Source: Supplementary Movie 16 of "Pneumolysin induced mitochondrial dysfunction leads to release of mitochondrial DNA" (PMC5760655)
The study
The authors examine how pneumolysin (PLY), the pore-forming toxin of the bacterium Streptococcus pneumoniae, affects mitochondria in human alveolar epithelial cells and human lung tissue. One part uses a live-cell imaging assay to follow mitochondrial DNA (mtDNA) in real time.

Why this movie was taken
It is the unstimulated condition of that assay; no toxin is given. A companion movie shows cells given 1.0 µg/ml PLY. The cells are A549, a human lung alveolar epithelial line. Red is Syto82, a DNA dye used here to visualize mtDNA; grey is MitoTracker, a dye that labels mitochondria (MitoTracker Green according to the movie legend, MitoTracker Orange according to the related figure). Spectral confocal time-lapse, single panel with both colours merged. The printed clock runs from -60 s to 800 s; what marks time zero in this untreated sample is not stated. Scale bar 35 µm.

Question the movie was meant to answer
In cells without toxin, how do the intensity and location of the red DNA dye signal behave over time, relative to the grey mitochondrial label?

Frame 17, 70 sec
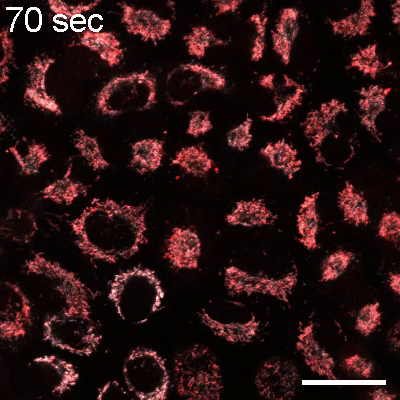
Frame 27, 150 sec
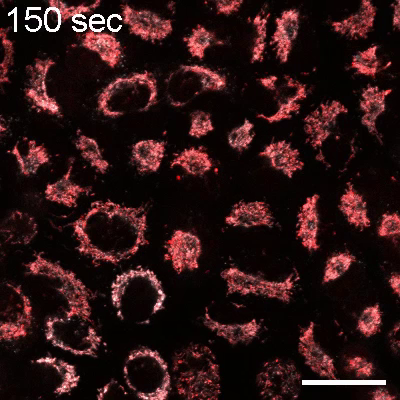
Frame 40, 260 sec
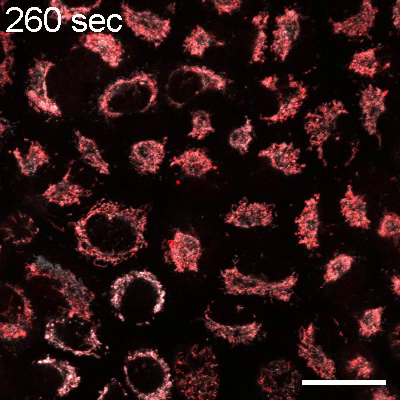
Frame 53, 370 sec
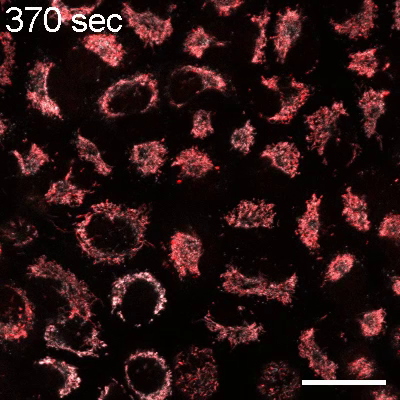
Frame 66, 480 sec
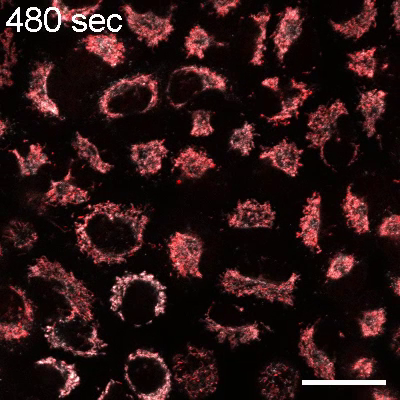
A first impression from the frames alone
Without toxin, a large coherent patch of network loses Syto82 within about 20 s, keeps MitoTracker, then refills. The upper network turns almost MitoTracker-only at 240-300 s and is Syto82-positive again by about 340 s. The rest of the cell keeps both dyes, so neither focus nor bleaching explains it. The notes record a transient cytoplasmic haze and a reversible gain in this cell's nucleus. Inference: a cationic dye leaves a depolarised, electrically connected stretch and is drawn back when it repolarises, so Syto82 loss alone cannot be read as mtDNA release. This matters directly for the toxin comparison. Reversible local depolarisation under illumination is known; its display by a dye used as an mtDNA reporter is the point of interest. True local nucleoid release is unlikely given the refill, but is not measured here.

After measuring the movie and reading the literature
DNA dye leaves mitochondria briefly, then returns
In two neighbouring lung cells given no toxin, patches of the mitochondrial network five times lost a red dye meant to mark mitochondrial DNA and then took it up again within minutes, and in the clearest cases the dye could be seen spreading through the cell meanwhile, so loss of this dye alone need not mean loss of mitochondrial DNA.

This movie is the no-toxin control of an assay in which loss of red Syto82 from mitochondria is read as release of mitochondrial DNA. Membrane potential was not recorded and no nucleoid marker was imaged, so the cause below is inferred.

Seen: five times, in two neighbouring cells of about 29 counted, a patch of network lost most of its red within one to two 10-s frames while the grey mitochondrial dye held. The red/grey ratio recovered in all five. Absolute red recovered nearly fully in two and partly in three, where grey in the fixed region had also fallen. In the largest event the rest of the cell did not change, which excludes focus, gain and bleaching as the main cause.

Where the dye went is clear only for the stronger events. In the largest, red summed over the cell was unchanged at the drop. Haze more than doubled beside the patch there and in one event of the neighbour, was small in two and absent in one. Nuclear red rose and fell back once in each cell, the neighbour's rise spanning two overlapping events; the last event showed only a small rise that did not reverse.

The best reading is that dye, not DNA, moved out and back. DNA particles would not be expected to spread smoothly through cytoplasm and nucleus in seconds and return. Brief depolarisation of a coupled stretch is the likeliest driver, since the dye is cationic by the authors' own account. A permeability change or swelling cannot be separated from it. Against a general depolarisation, untreated cells with the potential dye TMRE gave no comparable event, although 20 of 20 planted losses were found. Syto82 or its illumination may favour the events; this is untested.

With toxin, the onset looks alike but is not reversed. Whether depolarisation contributes to that loss is a question this control raises and does not answer. Reduced Syto82 in mtDNA-depleted cells, parallel PicoGreen loss and mtDNA measured in the supernatant support the authors, and are not touched by these events. In the parts examined, I found no FCCP test of Syto82 and no mention of reversible local loss; Fig 4B averages many cells.

Reversible flicker is known, the nearest paper opened being photo-induced flicker in TMRM-loaded myotubes, and SYBR Gold shows that nucleoid dyes can depend on potential. What is left as new is small: such events in the untreated control of this mtDNA reporter, in two cells of one movie.

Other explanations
1. Transient permeability or matrix-swelling change as the route, with depolarisation secondary: about 30%, overlaps with (b) and cannot be separated. For: patch mitochondria look looped and grey in the ROI falls about 40% after A2. Against: a 10-px wider zone falls only from 27 to 22, so movement explains part.
2. Real local nucleoid release and re-entry: about 2% for A2/B1/B2. Against: smooth haze and nuclear signal in 10-30 s, refill within minutes. Not excluded directly, and weaker evidence for A1 and B3.
3. Focus, motion, bleaching, gain: about 2%. Against: grey held, rest of cell and far background flat. Motion may add to the smaller events and to incomplete recovery. A true whole-field dip exists at frames 9-10 and looks different.
4. In-place change of dye brightness or unmixing error: about 3%. The grey rise at onset could be relief of energy transfer or unmixing; neither gives the haze and nuclear gain, but B3 lacks clear haze.
5. Shared outside trigger: 5-10%, as trigger only. A2 (about 240 s) and B1/B2 (about 290-300 s) lie on facing sides of adjacent cells; two cells cannot test it.

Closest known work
Nearest opened: PMC4244163 (passages). Photo-induced reversible depolarisation and repolarisation in TMRM-loaded myotubes, domains of median 6.3 µm2, reduced by cyclosporin A. Same: sudden local loss of a cationic dye and refill. Differs: a potential dye, not an mtDNA reporter; myotubes; smaller domains (here about 17-70 µm2).
PMC6143240 (opened): SYBR Gold nucleoid staining depends on potential; FCCP (tested before loading, in HeLa or A549) moves dye off mitochondria. Same principle; no local reversible loss in passages read.
PMC10679866 (opened): ThT follows potential and sensitises to blue light; not an mtDNA reporter.
PMC4463621 (opened): PicoGreen loss by enzymatic mtDNA depletion; different process.
PMC8278022, PMC3228761, PMC4655370, PMC3587568, PMC9146742: search openings only; transients and flickers.
PMC5760655: source.
Left as new: only that Syto82, used as a live mtDNA reporter, shows such events in its own untreated control (35 found no earlier report).

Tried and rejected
First script failed on an import. Repeated frames removed. Whole-field search at a strict threshold gave 11 detections that merge to A2, B1, B2, B3; A1 needed a looser one, which also passes unrelated small changes. A grey-rich cell before toxin in Movie 15 was grey from the start. TMRE candidates of 25-49 px looked like moving mitochondria. Whole-field changes at time zero set aside. Persistent MitoTracker loss not claimed: fixed ROI. Haze and nuclear gain were first measured in A2 only; repeating them in all events gave clear haze in 2 of 5, so the claim was narrowed. The claim that the toxin kinetics report depolarisation was withdrawn to a question. Summed red in a 60-px disc was nearly constant at all drops but is too coarse for the small patches to count as proof of conservation.

